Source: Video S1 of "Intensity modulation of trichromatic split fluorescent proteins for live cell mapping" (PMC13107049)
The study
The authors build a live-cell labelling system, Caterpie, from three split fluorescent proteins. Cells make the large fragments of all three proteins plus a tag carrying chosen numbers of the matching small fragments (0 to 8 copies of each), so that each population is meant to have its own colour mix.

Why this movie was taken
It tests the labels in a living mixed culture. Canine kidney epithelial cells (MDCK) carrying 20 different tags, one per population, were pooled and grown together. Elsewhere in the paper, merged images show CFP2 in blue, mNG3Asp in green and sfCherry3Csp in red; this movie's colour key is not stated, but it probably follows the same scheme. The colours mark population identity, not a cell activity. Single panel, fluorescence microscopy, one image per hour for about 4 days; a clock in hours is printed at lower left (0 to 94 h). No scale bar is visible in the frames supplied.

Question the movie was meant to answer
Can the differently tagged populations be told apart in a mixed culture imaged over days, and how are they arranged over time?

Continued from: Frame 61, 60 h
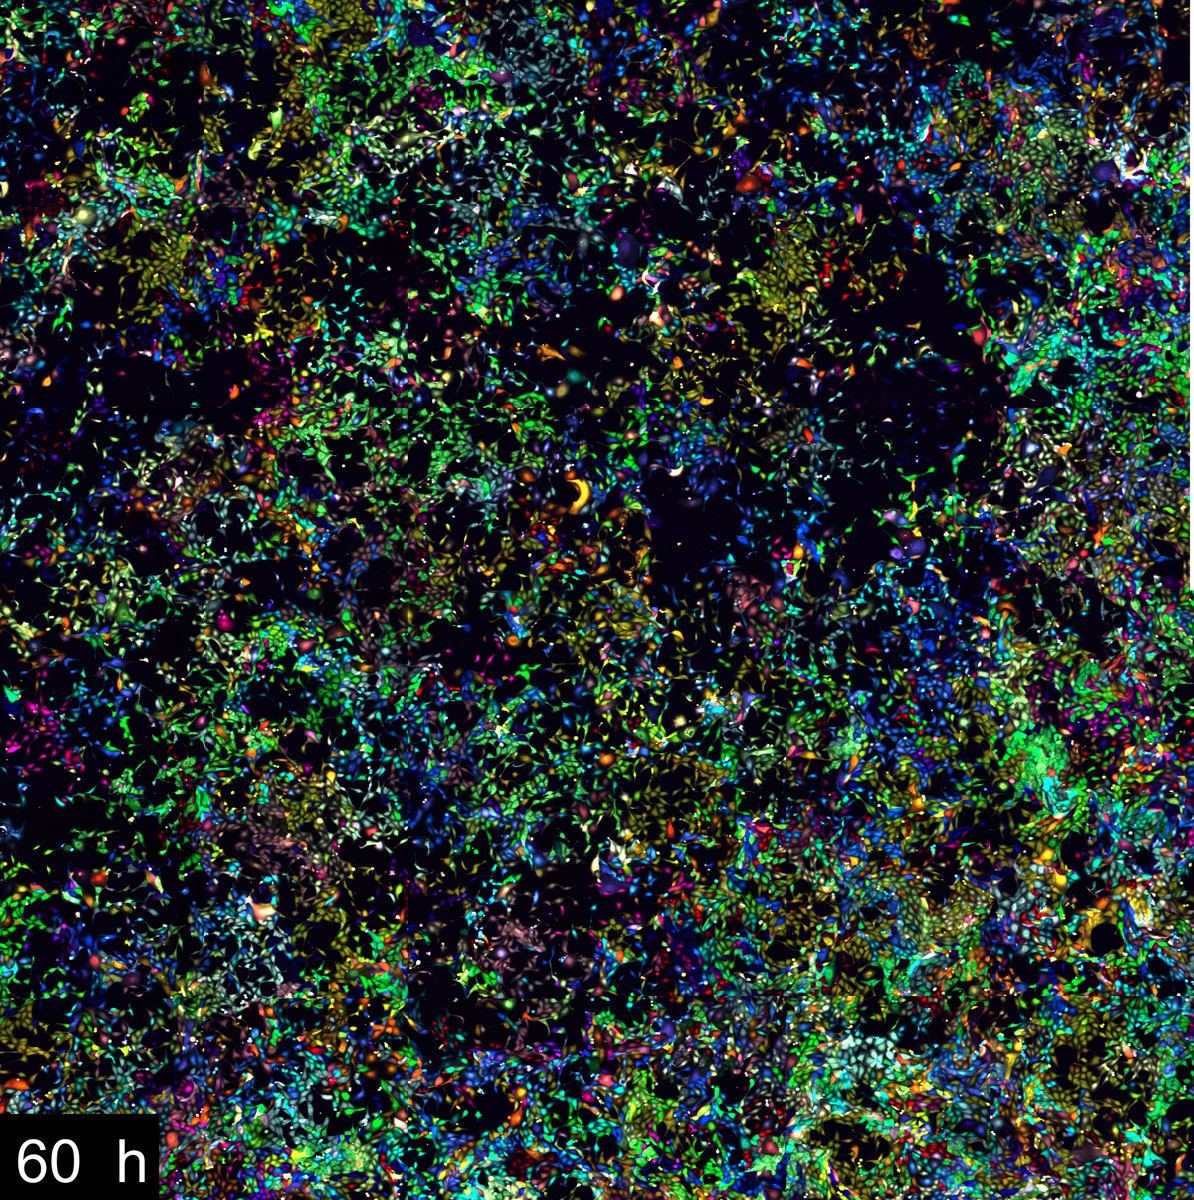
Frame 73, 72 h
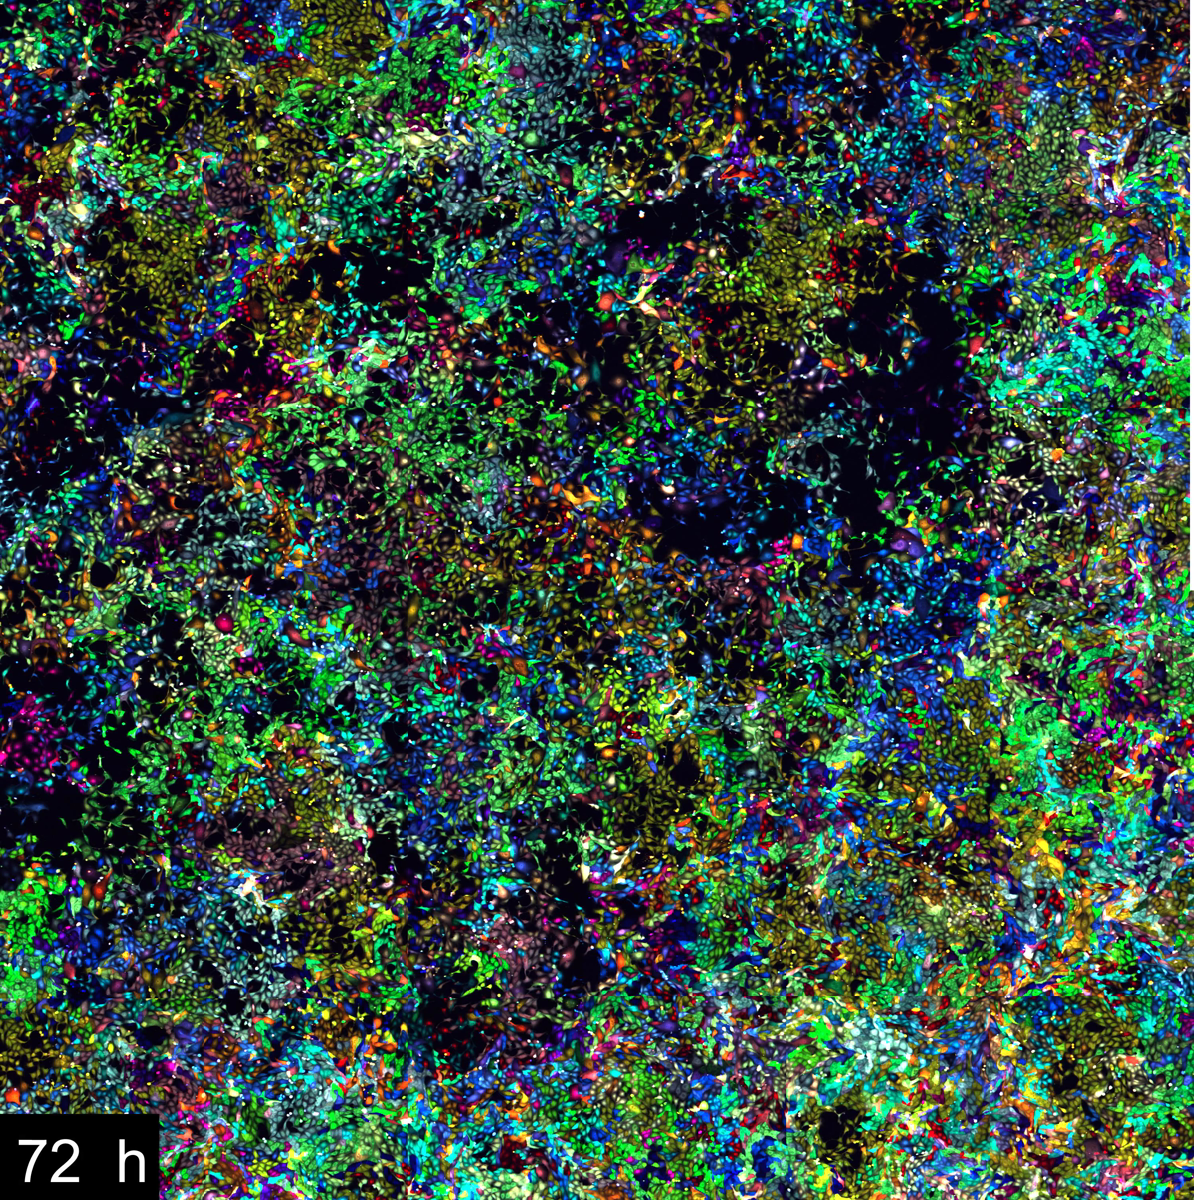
The lower-right populations are closing into a nearly continuous epithelium, while sparser regions catch up. One rounded hole there, bordered by a curved large cell, is covered within about 4 h. That is fast compared with the roughly 20 h doubling here, so bordering cells probably crawled or were pulled inward, with division supplying cells more slowly. Closure is not one-way: nearby, thin cells that bridge a sparse area pull back between about 64 and 69 h and leave a larger, clean round hole, which then begins to shrink. Bridges giving way suggests the surrounding layer is under tension. Elsewhere cell density rises gradually, and the broad gap right of centre is now broken up by cells, not closed. Some of its dark space already holds dim cells, and a pale CFP2- and mNG3Asp-containing group grows inside it.

Same-hue patches become packed with small, rounded cells, including a probably CFP2-rich group just below that gap, consistent with local proliferation under crowding. Long, bright cells run between patches, perhaps squeezed or overlapping there. Abutting populations keep sharp hue differences, so contact has not visibly blurred identity, and the result is a fine mosaic, not large territories.

The central giant cell stays an arc around its round gap until about 63 h. As the gap fills it broadens, and by about 66 h it is irregular and branched, wrapping around neighbours; no division is visible.

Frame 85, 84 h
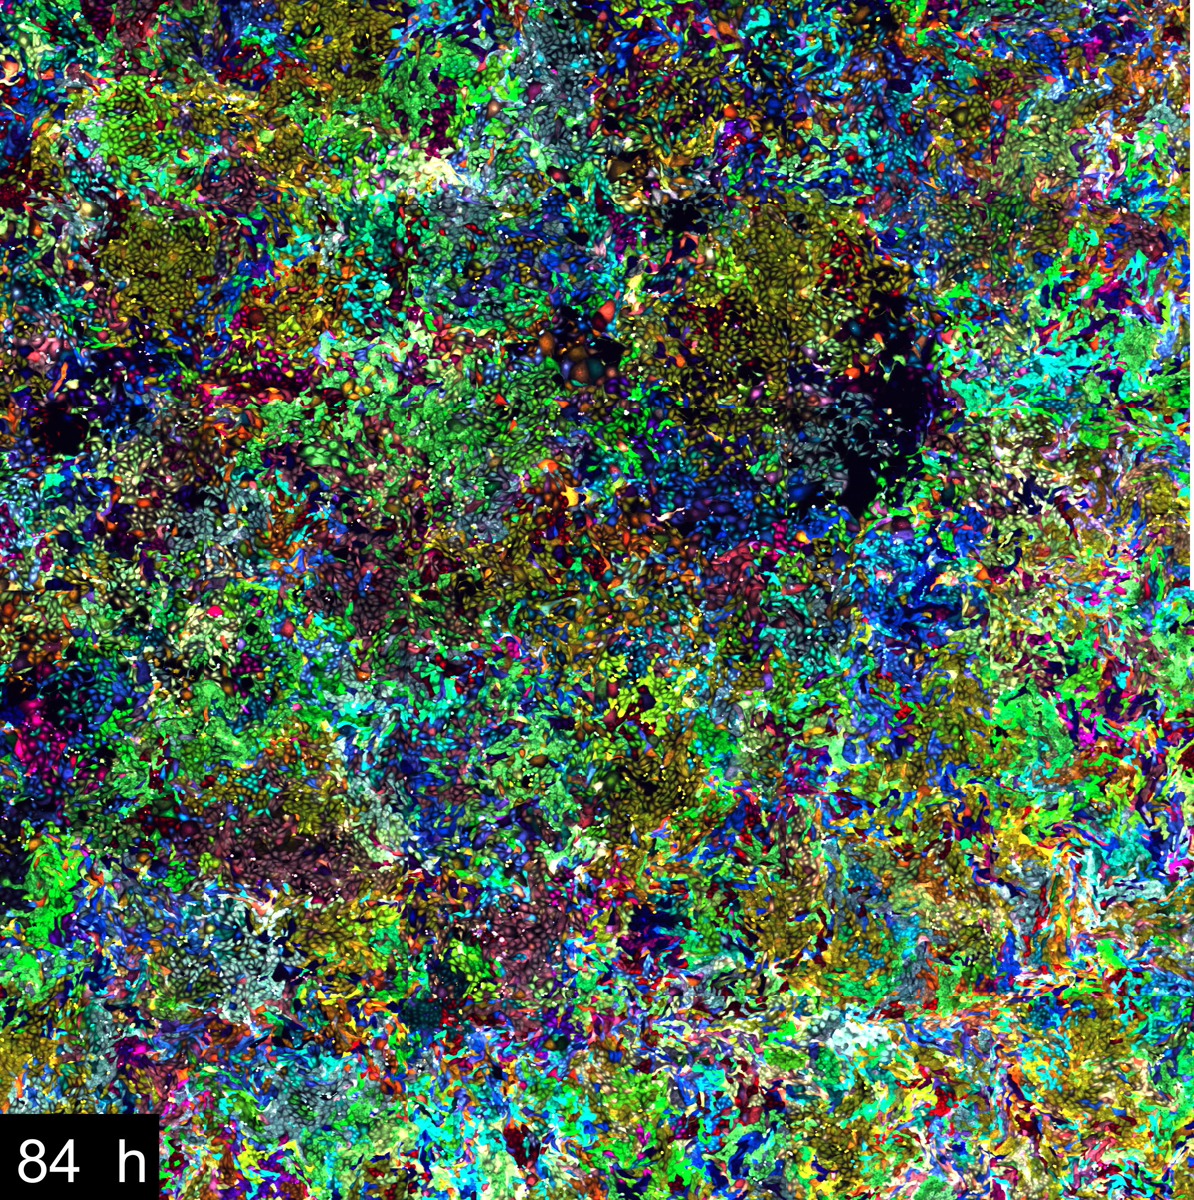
The mosaic is now becoming a nearly continuous epithelium across most of the field. Gaps in the left and central regions fill gradually as cell density rises, as expected from continued division plus crawling into free space. Right of centre, probably CFP2-rich cells fill the lower arm of the broad gap, mostly by about 80 h. The rest narrows from two directions: a pale population inside it grows from loose rings of cells into a packed patch, while the dense populations on its far side advance inward. A dense CFP2-rich patch below shifts with them by several cell widths. Neighbouring regions now move in a shared direction much more than before about 66 h, so the layer has become collectively mobile, probably coupled through cadherin and driven from dense toward sparse areas.

Toward the lower right, cells shear into long interlocking streaks around compact patches of small, rounded cells. A few straight edges follow image-tile borders. Some tiny bright round bodies are dividing cells, since a cell rounds into a bright pair and two same-hue cells replace it within an hour or two. Others stay round for many hours and may be dying or extruded by crowding.

Neighbouring hues stay sharp despite this deformation, as stable tag ratios predict. The central giant cell remains traceable by its hue, still branched and wrapped around smaller neighbours.

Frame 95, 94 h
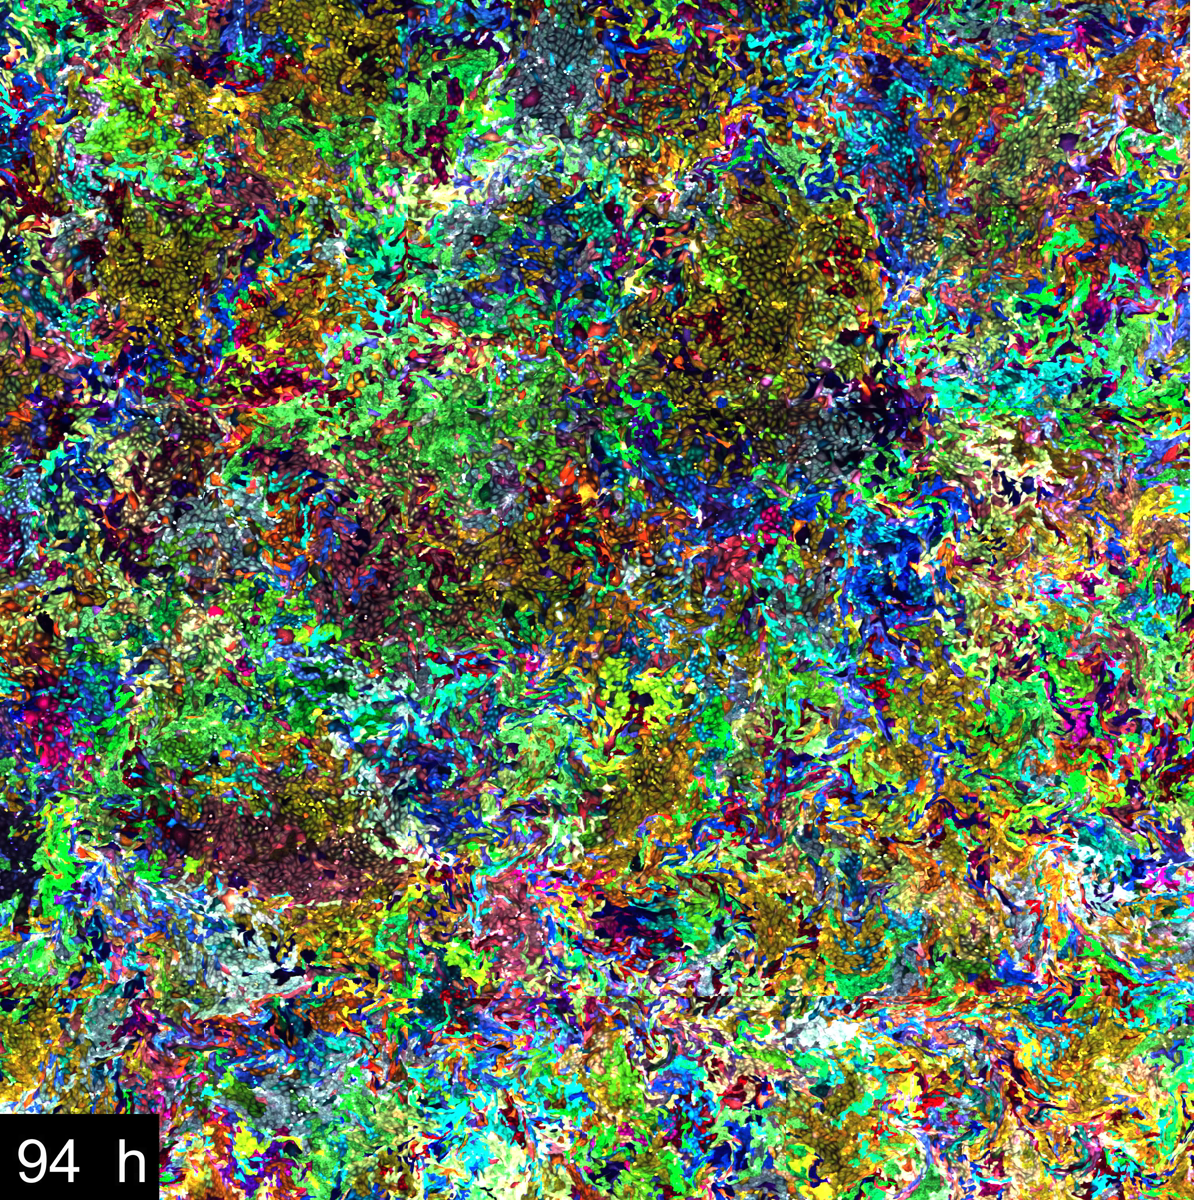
The epithelium is now all but closed, and its crowded cells still shift as a collective. Right of centre, the last broad gap shrinks steadily; its lower part is mostly covered by about 91 h, and by 94 h only a small dark remnant with dim cells persists. Dense populations on its right stream into it at roughly a third of a cell width per hour, while the pale population inside it keeps packing. This final step ends a closure already under way for more than a day, so advance of the bordering sheet and division within the gap both contribute. The left-edge gaps also fill, partly with dim cells.

Long cells form curved streams, especially toward the lower right and lower left. Average motion converges on the sparser areas more than it circles, as expected of sheet-like flow down a density difference; tile borders cannot explain most streaks. Several large patches of small, cobblestone-like cells barely move, but others, including the CFP2-rich one below the gap, are carried along by a few cell widths. Same-hue packing therefore slows movement only slightly on average, and position in the flow matters more.

The central and lower-left giant cells remain distinct, though squeezed and irregular, so they have survived the whole 94 h. Neighbouring populations stay sharply different locally, arranged as a sheared mosaic with a few larger clonal-looking patches. That supports stable tag ratios, though bright cells now reach the display limit, which distorts their hue, and the eye cannot confirm all 20.

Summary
Each MDCK cell carries a tag whose small-fragment copy numbers should set its ratio of CFP2, mNG3Asp and sfCherry3Csp, so hue reports population identity. At 0 h, the cells lie sparse and mixed, as singles and small, often same-hue clumps. From about 6 h they flatten, and by 12–24 h many are spindle-shaped and dispersing, which probably reflects integrin- and actin-driven spreading. Division is visible from the first hours as cells that round into bright pairs and respread as two cells of the same hue; some cells also fragment and die. Total fluorescence doubles about every 20 h and slows only near the end. By 36–48 h division builds same-hue neighbourhoods faster than migration scatters them. Patches meet by 60 h, first toward the lower right, which was seeded densest. Holes there mostly close, though some reopen as bridging cells retract. The last broad gap closes over more than a day, from about 60 to 94 h, both from cells multiplying inside it and from dense neighbours streaming in. Motion becomes collective from about 72 h, and the crowded layer deforms into streaks and curved streams around cobblestone patches. Cadherin coupling could explain this, but junctions and adhesions were not labelled.

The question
The movie answers this partly. Many populations can be told apart locally throughout: neighbouring groups keep different hues from 24 h to 94 h, through spreading, division, contact and shear, and daughters of visible divisions keep the parent's hue. The overall mix of hues also changes little in four days, although individual populations were not followed. The arrangement is clearer. Scattered cells and clumps (0 h) become loose, interleaved groups (24 h), then small patches (48 h), then a fine mosaic (72 h), and finally a sheared, nearly closed mosaic with some larger same-hue domains (94 h). The movie does not show that all 20 are separable. Similar ratios look alike by eye, dim populations may be missed, crowded cells may overlap, and bright cells reach the display limit late on. Confirmation needs per-cell ratios compared with pure cultures and tracked lineages.

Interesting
1. Some same-hue patches stay cobblestone-like and almost still while neighbouring populations stretch into streams (72–94 h), yet others are carried several cell widths toward the remaining gap. Position in the flow and local density probably matter more than population, but differences in cohesion are possible. Stain E-cadherin and actin, and swap tags between clones.

2. Unusually large cells persist for all 94 h. The central one spreads into a thin disc over the first day, contracts and respreads (39–48 h), becomes an arc bordering a gap (52–63 h), then stays branched among crowded neighbours, without visible division. They could be polyploid or senescent. I am confident they are living cells, less so that each has one nucleus. Label DNA and membranes, and assay senescence markers.

3. One hue, probably a mixed mNG3Asp–sfCherry3Csp ratio, forms several broad domains by 94 h, but hues in this range make up a similar share of the signal-bearing area from start to end, roughly 14–20%. Large domains therefore need not mean faster growth; clumped seeding and weak dispersal, or similar tags merging by eye, could explain them. Confidence is moderate. Count unmixed cells over time from equal seeding, repeating with swapped tags.

